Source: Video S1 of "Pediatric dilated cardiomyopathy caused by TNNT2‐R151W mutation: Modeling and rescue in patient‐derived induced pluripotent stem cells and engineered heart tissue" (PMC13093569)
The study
The authors made iPSC lines from two unrelated children with dilated cardiomyopathy (DCM1 and DCM2), both heterozygous for TNNT2-R151W (cardiac troponin T), and matched lines overexpressing wild-type TNNT2. They differentiated these into cardiomyocytes, cast them in a fibrin/Matrigel gel between flexible PDMS pillars to form engineered heart tissue (EHT), and compared contraction.

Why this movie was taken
It is one of four videos (S1-S4) covering mutant and overexpressing EHTs from both patients. The caption does not say which tissue this is; from the order it may be DCM1 R151W, but this is unsure. Single greyscale transmitted-light view, no fluorescent marker. For force analysis, EHTs were filmed on day 14 under 1 Hz stimulation, tracking one-dimensional movement of the pillar head. Pillars are 12 mm long, 1.2 mm in diameter and 6.5 mm apart. Analysis recordings were 3.79 µm/pixel, which may apply here. Frame interval not stated; no clock or scale bar visible.

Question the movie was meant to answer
How does this EHT contract under stimulation, and how far does it move the pillar?

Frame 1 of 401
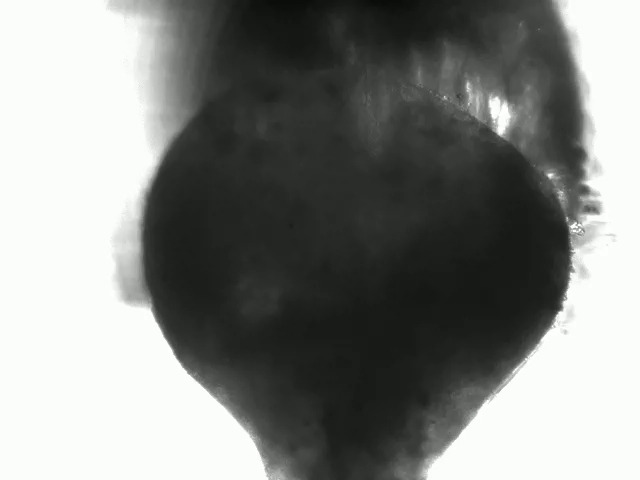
Human iPSC-derived cardiomyocytes in a fibrin/Matrigel gel have formed a strip of heart muscle anchored at both ends to flexible PDMS pillars. Here we see one end: the tissue forms a broad bulb around its pillar, then tapers into the neck leading to the second pillar, outside the view. The smooth, straight flank along this taper suggests that the cells have compacted the gel and carry tension along the strip. The bulb is so thick and light-absorbing that individual cells and sarcomeres cannot be seen.

In cardiomyocytes generally, each stimulus triggers calcium release. Calcium binds troponin C, and troponin T, which ties the troponin complex to tropomyosin, helps pass that signal on so myosin can pull on actin. Shortening should draw the pillar toward its partner, and the bent pillar should spring back as calcium is cleared. Many DCM troponin mutations lower thin-filament calcium sensitivity, so R151W might weaken this pull, but this tissue's genotype is uncertain and there is no control in view.

One frame cannot show whether the muscle is resting or mid-beat, because even resting tissue holds passive tension. This outline is therefore the provisional reference: a beat should shift the bulb toward the neck, then return it.

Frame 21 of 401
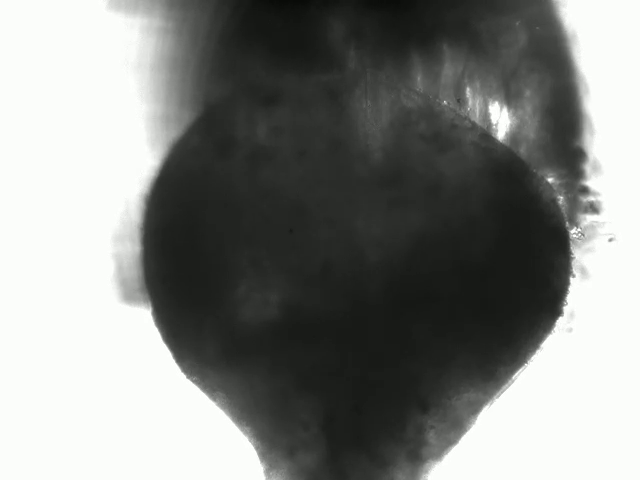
The heart muscle rests, then starts to contract. For most of this interval the bulb barely moves, so the tissue is probably in diastole, with troponin–tropomyosin keeping most myosin off actin; frame 1 therefore looks like a reasonable resting reference. From about frame 17, surface landmarks and a dark spot inside the bulb shift together toward the neck, reaching roughly 18-19 µm by frame 21 if the 3.79 µm scale applies here. After the first frame they cover about 4 µm per frame, slowing a little at the end.

The bulb keeps its width and outline as it moves, which suggests that it is mostly being carried by shortening along the strip, much of it out of view, rather than squeezing itself. Near-simultaneous movement fits electrically coupled cells releasing calcium together, although neither calcium nor the stimulus is visible, so a spontaneous beat is also possible. Passive drift would probably be slower, but only recoil will settle that. The peak may not have been reached, so this shift is not yet the full pillar displacement.

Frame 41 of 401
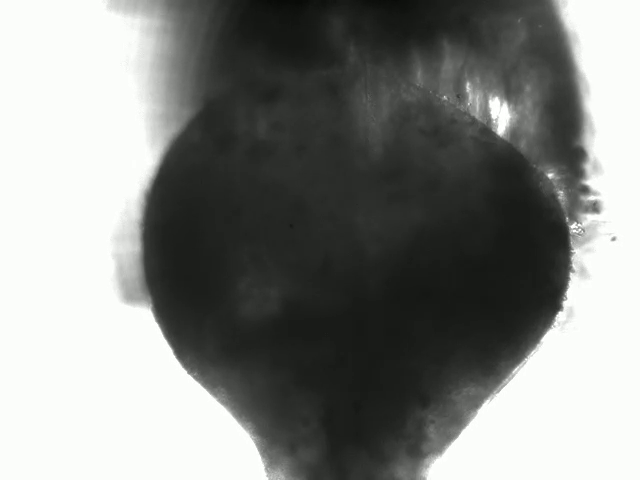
The heart muscle completes its twitch and relaxes. The tissue shortens a further 4 µm or so after frame 21, easing to a rounded peak near frame 24 at about 22 µm from rest (at the assumed scale), and stays within a tenth of that from about 22 to 26. It then lets go: the surface landmarks and internal dark spot recoil together, fastest between about 28 and 31, and settle more slowly from about 34. By 41 they are back within 1 µm of their starting position. This recoil makes passive drift unlikely, and out-of-focus structures beside the bulb stay almost still, which argues against stage movement.

Underneath, calcium is probably being pumped back into the sarcoplasmic reticulum and out through the sodium–calcium exchanger. As it leaves troponin C, tropomyosin again blocks myosin and the bent pillar re-stretches the tissue. The slower tail may reflect the last crossbridges detaching or viscous drag in the gel. One beat of roughly 22 µm cannot establish pacing or genotype; the next onset will give the beat interval in frames.

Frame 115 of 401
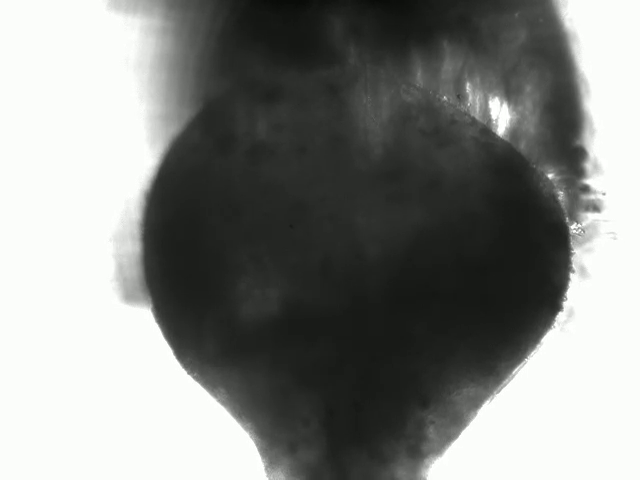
The muscle gives two more complete beats and rests between them. The first starts about frame 57 and peaks at 64; the second starts about 96-97 and peaks near 104. Both carry the bulb and its surface granules about 22 µm toward the neck (at the assumed scale), the same as the first beat, so contractility shows no fading. Between them the tissue holds almost still from about 78 to 95.

At 115 the second of these twitches is nearly over: the flank, granules and internal dark spot lie within about 2 µm of their resting position and are still easing back. The pillar is therefore close to the same balance with the tissue's passive tension, with no visible contracture or slackening. The long rest suggests that calcium is cleared and crossbridges detach well before the next activation.

The three beats fall about 40 frames apart. If pacing is 1 Hz, that implies about 40 frames per second, but without a clock regularity alone cannot separate pacing from spontaneous rhythm, and genotype remains unresolved.

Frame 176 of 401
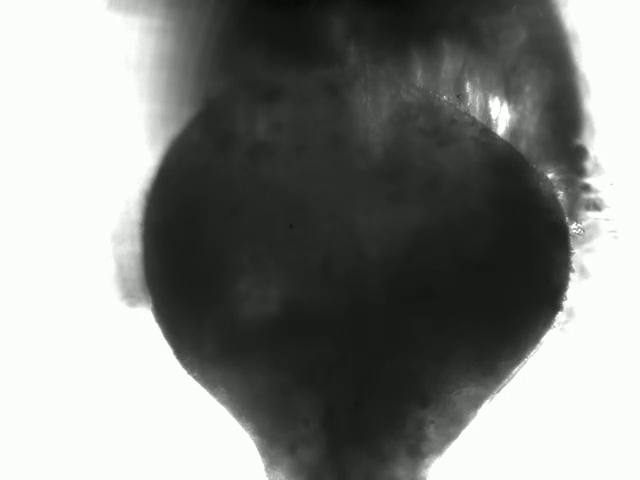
The heart muscle gives another complete twitch, then returns to diastole. The flank and attached granules are at rest at frame 136, start toward the neck at 137, peak about 144-145, have recoiled by some 70% at 151, and creep back only slightly from about 156 through 176. The excursion is again about 22 µm at the assumed scale, so successive beats recruit similar crossbridge force, with no clear fatigue or alternation.

This onset falls 40 frames after the previous one, directly supporting the cycle inferred earlier. The active phase takes roughly 20 frames, leaving about half the cycle at rest; calcium removal and crossbridge detachment therefore probably keep up with this rate.

For small bends, pillar force scales with deflection, so repeatable travel suggests repeatable force. However, the pillar head is hidden inside the tissue, making surface travel only a proxy, and without stiffness or a matched control it cannot show whether troponin T is impaired.

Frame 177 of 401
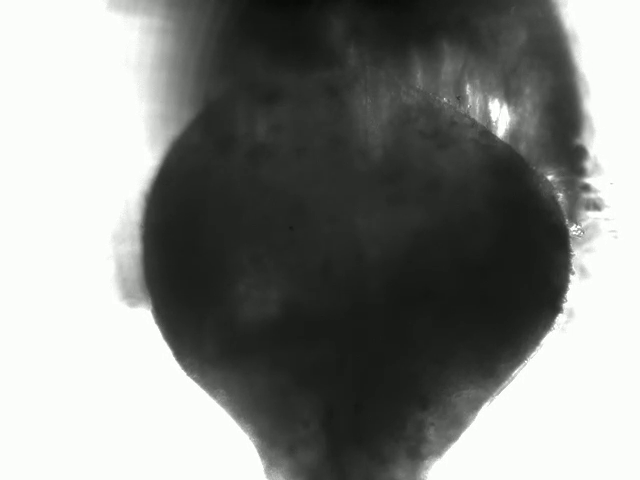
The heart muscle leaves diastole and starts its next twitch. In a single frame, the dark spot inside the bulb and the granules along the flank move together about 7 µm toward the neck (at the assumed scale), roughly a third of the usual excursion, while the out-of-focus edge beside the bulb stays put. Earlier upstrokes covered about 4 µm per frame, so this larger step probably reflects uneven frame spacing, not a faster twitch. At the inferred 40 frames per second, those earlier upstrokes give a peak speed near 0.17 mm/s.

Such an abrupt start probably means that electrically coupled cells release calcium almost together, freeing actin sites so that many crossbridges attach before the bent pillar pushes back strongly. The bulb keeps its shape, again as if towed by shortening along the strip.

The previous onset came at frame 137, so this one fits the 40-frame cycle. Such regularity favours pacing without proving it. The peak is still ahead, so this step shows how quickly the muscle activates, not how far it bends the pillar.

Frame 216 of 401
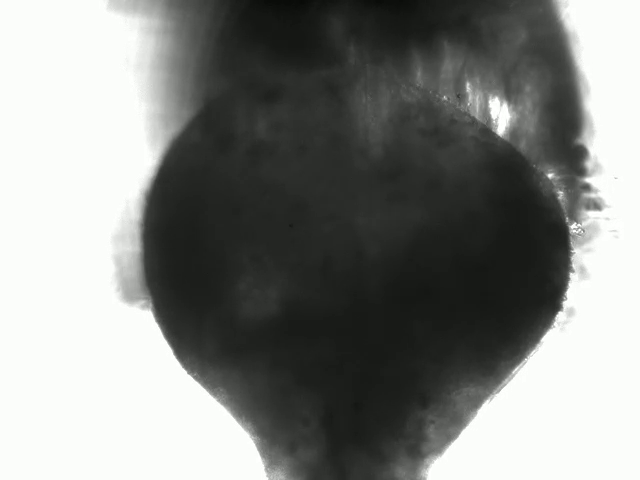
The heart muscle completes the twitch that began at frame 177 and returns to diastole. By frames 184-185 the granules on the flank have been pulled about 15 µm further toward the neck, for roughly 22 µm in total at the assumed scale, matching earlier beats. At 190 they are midway through recoil, with a little under half of the excursion left; they are settled by about 197 and hold close to that position through 216.

The tissue therefore reaches peak about 8 frames after leaving rest, is half relaxed 5-6 frames later, and has lost nine-tenths of the excursion by about 18 frames, or nearly half a second if 40 frames per second is right. Such recoil suggests calcium leaves troponin C fast enough for crossbridges to let go and the bent pillar to re-stretch the muscle. The small remainder after 194 again fits a slower tail, from late crossbridge detachment or gel viscosity.

No extra beat shows in the roughly 20 quiet frames, which argues against an early spontaneous beat breaking into the rhythm. If the 40-frame cycle holds, the next onset is due almost immediately.

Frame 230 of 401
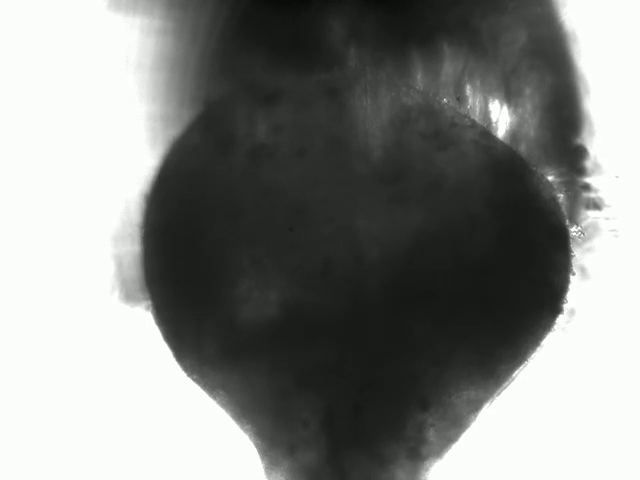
The heart muscle fires again on schedule, reaches its peak, and is caught midway through relaxation. The dark spot and flank granules rest at frame 216. By 218 they have moved about 7 µm toward the neck at the assumed scale, by 221 about 18 µm, and they crest at about 22 µm near 224-225. The onset comes 40 frames after the last one, strengthening the case for pacing.

The brief crest is probably the stage where the pillar's spring force roughly balances the muscle's pull, with newly attaching crossbridges matched by those letting go. The recoil starts gently, then steepens from about 227, and about 10 µm remains at 230. That fits falling calcium reducing the number of attached crossbridges until the spring wins.

At the same delay in the previous beat, frame 190, the tissue was at almost the same point, so relaxation timing repeats as closely as the onset. The peak also matches earlier beats, again with no sign of fatigue.

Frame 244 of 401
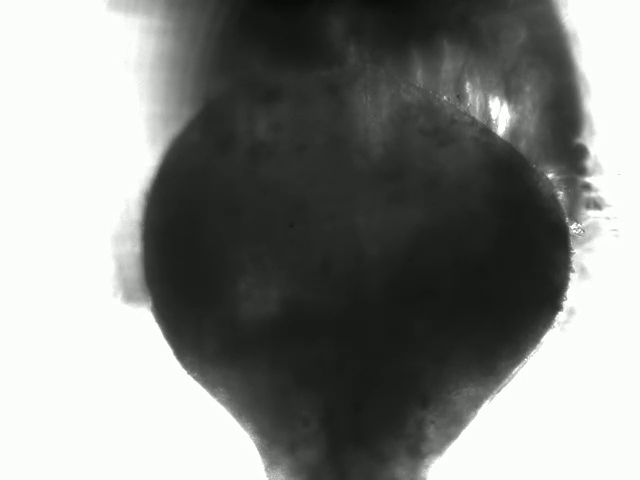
The heart muscle finishes relaxing and re-enters diastole. The dark spot inside the bulb and the flank granules recoil together by the remaining 10 µm or so (at the assumed scale). Most of this happens by about frame 235, and there is little further movement from roughly 237 to 244. The tissue settles about 20 frames after onset, as in the previous beat.

During the recoil, the bent pillar probably returns stored elastic energy and re-stretches the strip. As crossbridges let go, the spring force exceeds the muscle's pull, and lengthening may itself speed detachment, as faster stretch does in relaxing rat heart muscle (PMC10911597), making this phase steeper than its gentle start.

Relaxation speed is not a simple readout of troponin T. In other work the ΔK210 troponin T mutation lowered calcium sensitivity and sped relaxation in mouse muscle (PMC5159616), whereas R131W gave smaller contractions with slower kinetics in guinea pig cells (PMC7473929). Prompt relaxation here therefore cannot be read as healthy or mutant function; that needs the matched control.

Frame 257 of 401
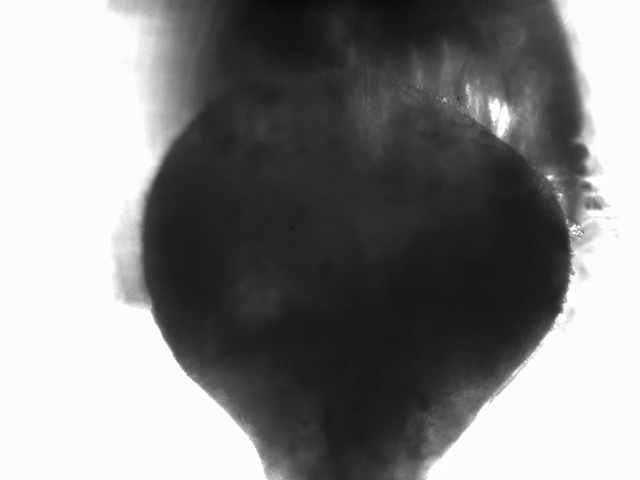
The heart muscle stays in diastole until about frame 255, then starts another twitch. The dark spot and flank granules hold almost still from 245 to 255, and by 257 they have moved together about 7 µm toward the neck (at the assumed scale), nearly a third of the usual excursion. The pillar's peak bend is still to come.

During the quiet phase the cells probably recover their sodium and calcium channels and refill the sarcoplasmic reticulum. The next depolarisation can then open L-type channels and trigger calcium release. This excitation must slightly precede the visible shift, but we cannot see it.

The timing is informative. At 177 the muscle was caught at the same early point of its upstroke. Because the bulb moves so fast there, two cycles must have taken 80 frames to within about one frame. In other work, unpaced iPSC-cardiomyocytes often vary more from beat to beat, so this further favours capture by the stimulator, though a steady intrinsic rhythm remains possible.

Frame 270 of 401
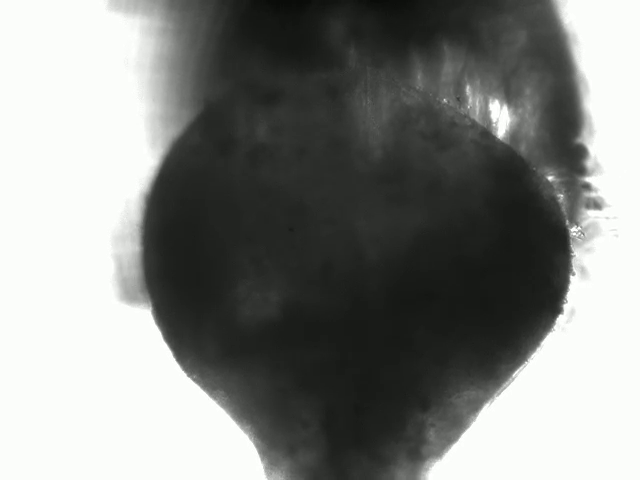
The heart muscle completes its shortening, briefly holds the pillar bent, and is caught midway through letting go. The dark spot and flank granules reach about 18 µm from rest by frame 261 and crest near 264-265 at about 22 µm (at the assumed scale). They stay within a tenth of that through 266, then recoil, leaving about 10 µm at 270. The peak matches earlier beats.

Shortening takes about eight frames, and the muscle needs only five to six more to lose half of its excursion. Probably myosin keeps cycling while calcium still occupies troponin C, and pull and pillar spring stay balanced only briefly before falling calcium tips that balance.

This state closely matches both 230 and 190, 40 and 80 frames earlier. Peak height, onset and recoil now all repeat on the same cycle, as expected if each beat releases and clears a similar amount of calcium, although calcium is not imaged.

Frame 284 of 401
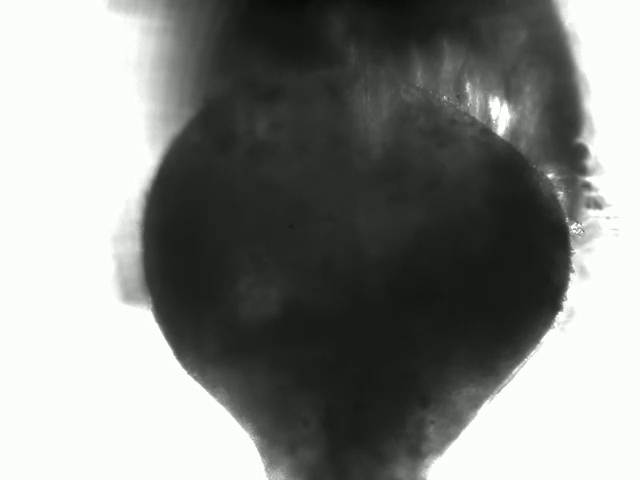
The heart muscle lets go and the pillar pulls it back close to its diastolic length. The dark spot in the bulb and the flank granules recoil together by the remaining 10 µm or so (at the assumed scale), mostly by frame 275, and show little further movement after 277. Probably calcium has fallen far enough that tropomyosin blocks new crossbridge attachment, so the pillar spring meets little active resistance.

This repeats the recoil between 230 and 244 almost exactly 40 frames later, so the tail of relaxation is as repeatable as the onset.

The tissue settles about 20 frames after onset, half a second at the inferred frame rate, which leaves an equally long rest before the next activation is due. Calcium stores and channels therefore probably have ample time to recover at this rate.

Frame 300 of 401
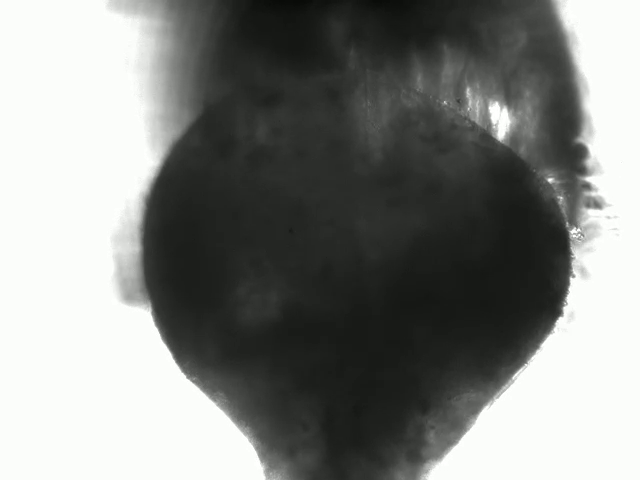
The heart muscle rests until about frame 296, then pulls most of its twitch within a few frames. By 300 the dark spot inside the bulb and the flank granules have moved about 18 µm together toward the neck (at the assumed scale), some 80% of earlier peaks. The steps are uneven, with bulb positions repeating between some frames and jumping at others, so frame spacing is irregular here; the earlier, evenly spaced beats remain the better guide to speed.

Such fast loading needs crossbridges to attach almost together across the strip, probably because calcium release is tightly synchronised by excitation spreading through gap junctions. The flank near the neck bows slightly more than at rest, by roughly 2 µm as in earlier beats, so this part of the tissue may be deforming a little as it shortens, not only being towed.

The beat starts on the 40-frame cycle, to within a frame. The previous diastole shows no extra beat.

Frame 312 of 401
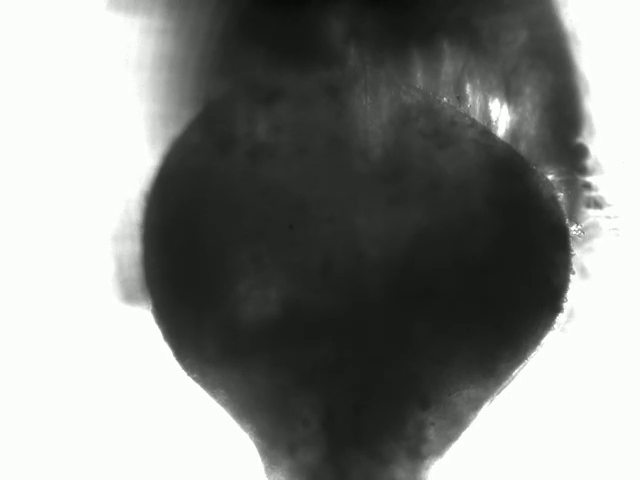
The heart muscle reaches the top of its twitch, then releases the pillar. The dark spot inside the bulb and the flank granules move about 4 µm more toward the neck by frames 304-305, for a peak near 22 µm (at the assumed scale), matching earlier beats. They ease back slightly by 306, then recoil faster, so only about 5 µm remains at 312.

This gentle-then-steep release probably reflects a shrinking pool of attached crossbridges: as calcium falls, the pillar's spring increasingly outweighs the muscle's pull, and re-stretching the strip may hasten detachment.

At 270, two frames earlier in its own beat, about 10 µm remained. On this slope the bulb covers 2-3 µm per frame, so the two beats lie on the same relaxation curve, with no sign of altered calcium or troponin kinetics.

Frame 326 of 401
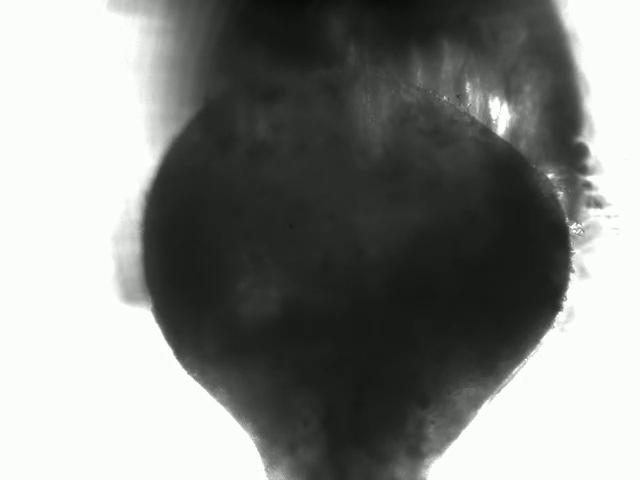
The heart muscle finishes its recoil and stays in diastole. The dark spot inside the bulb and the flank granules move back most of the last 5 µm (at the assumed scale) by about frames 315-317. They then hold nearly still through 326, with no extra beat. The pillar's spring is again balanced by the tissue's passive tension, so few force-bearing crossbridges probably remain while the cells keep cytosolic calcium low and restore calcium to their stores.

Counting from an onset at about 297, the tissue settles in roughly 20 frames, as in the previous beats, so twitch duration is steady. A 40-frame cycle puts the next onset at about 336-337.

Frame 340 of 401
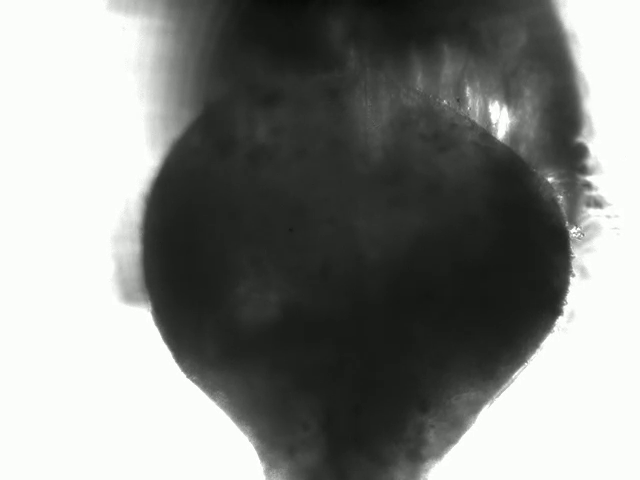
The heart muscle leaves diastole on schedule and shortens most of the way through another twitch. The dark spot in the bulb and the flank granules are still through frame 335. They have moved about 11 µm toward the neck by 338 and about 15 µm by 340 (at the assumed scale), with positions again repeating and jumping as frame spacing slips. Earlier beats peaked at about 22 µm, so roughly a third of the shortening remains as late-attaching crossbridges add force against the stiffening pull of the bent pillar.

Onset falls at 336-337, against 177 and 257 for the beats four and two cycles before, so the cycle is 40 frames to within a frame and is not lengthening. That favours steady pacing over drifting pacemaker activity.

The flank again bows slightly near the neck, as at 300, supporting some small local deformation there as the strip shortens. Its cause could be active shortening or passive gel strain.

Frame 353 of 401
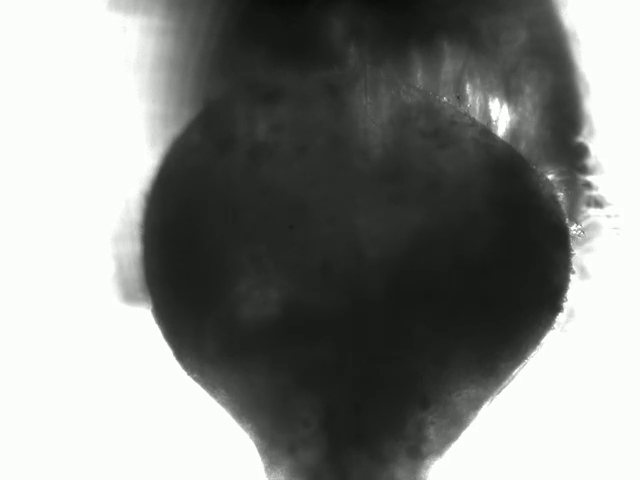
The heart muscle tops out its twitch and then gives most of it back to the pillar. The dark spot in the bulb and the flank granules move another 7 µm or so toward the neck by frames 344-345, for a peak of about 22 µm (at the assumed scale), matching earlier beats. They ease back by about 346, then recoil steeply until only about 4 µm remains at 353. Probably calcium is leaving troponin C and too few crossbridges remain to hold the bent pillar.

This is about 16-17 frames after onset, and the bulb is slightly further back than at 312, a frame earlier in its own beat. The two points fit one relaxation curve, without needing a change in calcium handling or troponin kinetics.

The flank's slight bow near the neck looks reduced as the muscle relaxes, consistent with reversible deformation tied to each beat.

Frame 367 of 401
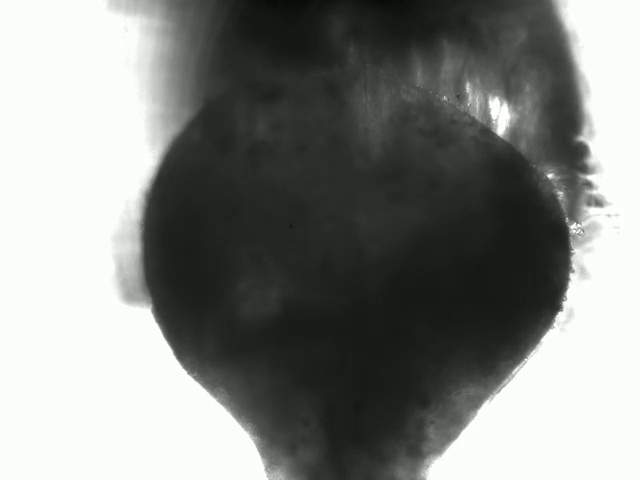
The heart muscle gives up the last of its twitch and stays in diastole. The flank granules and the dark spot in the bulb move back by most of the final 4 µm (at the assumed scale) by about frames 355-358, then show no clear movement through 367. The tissue thus settles roughly 20 frames after onset, as in previous beats, so twitch duration again looks steady.

The flank near the neck has regained its resting line, supporting elastic deformation there that reverses with each beat. The pillar spring is probably once more balanced by passive tension in the cells and gel, with few crossbridges still bearing load. The resting position lies only about 2 µm nearer the neck than at the start, so any build-up of residual contraction or gel creep is small, and calcium removal is probably keeping pace.

No extra beat interrupts the rest. A 40-frame cycle puts the next onset near 377.

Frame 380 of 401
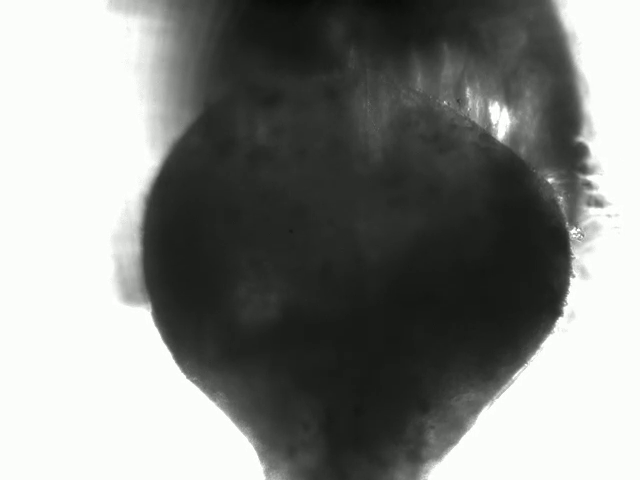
The heart muscle ends its rest as predicted and pulls through most of another twitch. The dark spot in the bulb and the flank granules hold still through frame 376. They have moved about 11 µm toward the neck by 378 and about 18 µm by 380 (at the assumed scale), some 80% of earlier peaks, and no extra beat interrupted the rest.

At 338 the muscle was caught at about the same point, so this cycle is 40 frames to within about one. Five cycles now span 200 frames from 177, which further favours steady pacing, though the stimulus remains unseen.

Frame spacing is again uneven here, so shortening speed is better read from the evenly spaced early beats: about 4 µm per frame over most of the first half, falling to about 1 µm per frame just before the peak. That slowing fits muscle's force-velocity relation, since the bending pillar loads the crossbridges more, although falling calcium could also contribute. The flank bows near the neck again, so this reversible deformation recurs with the beat.

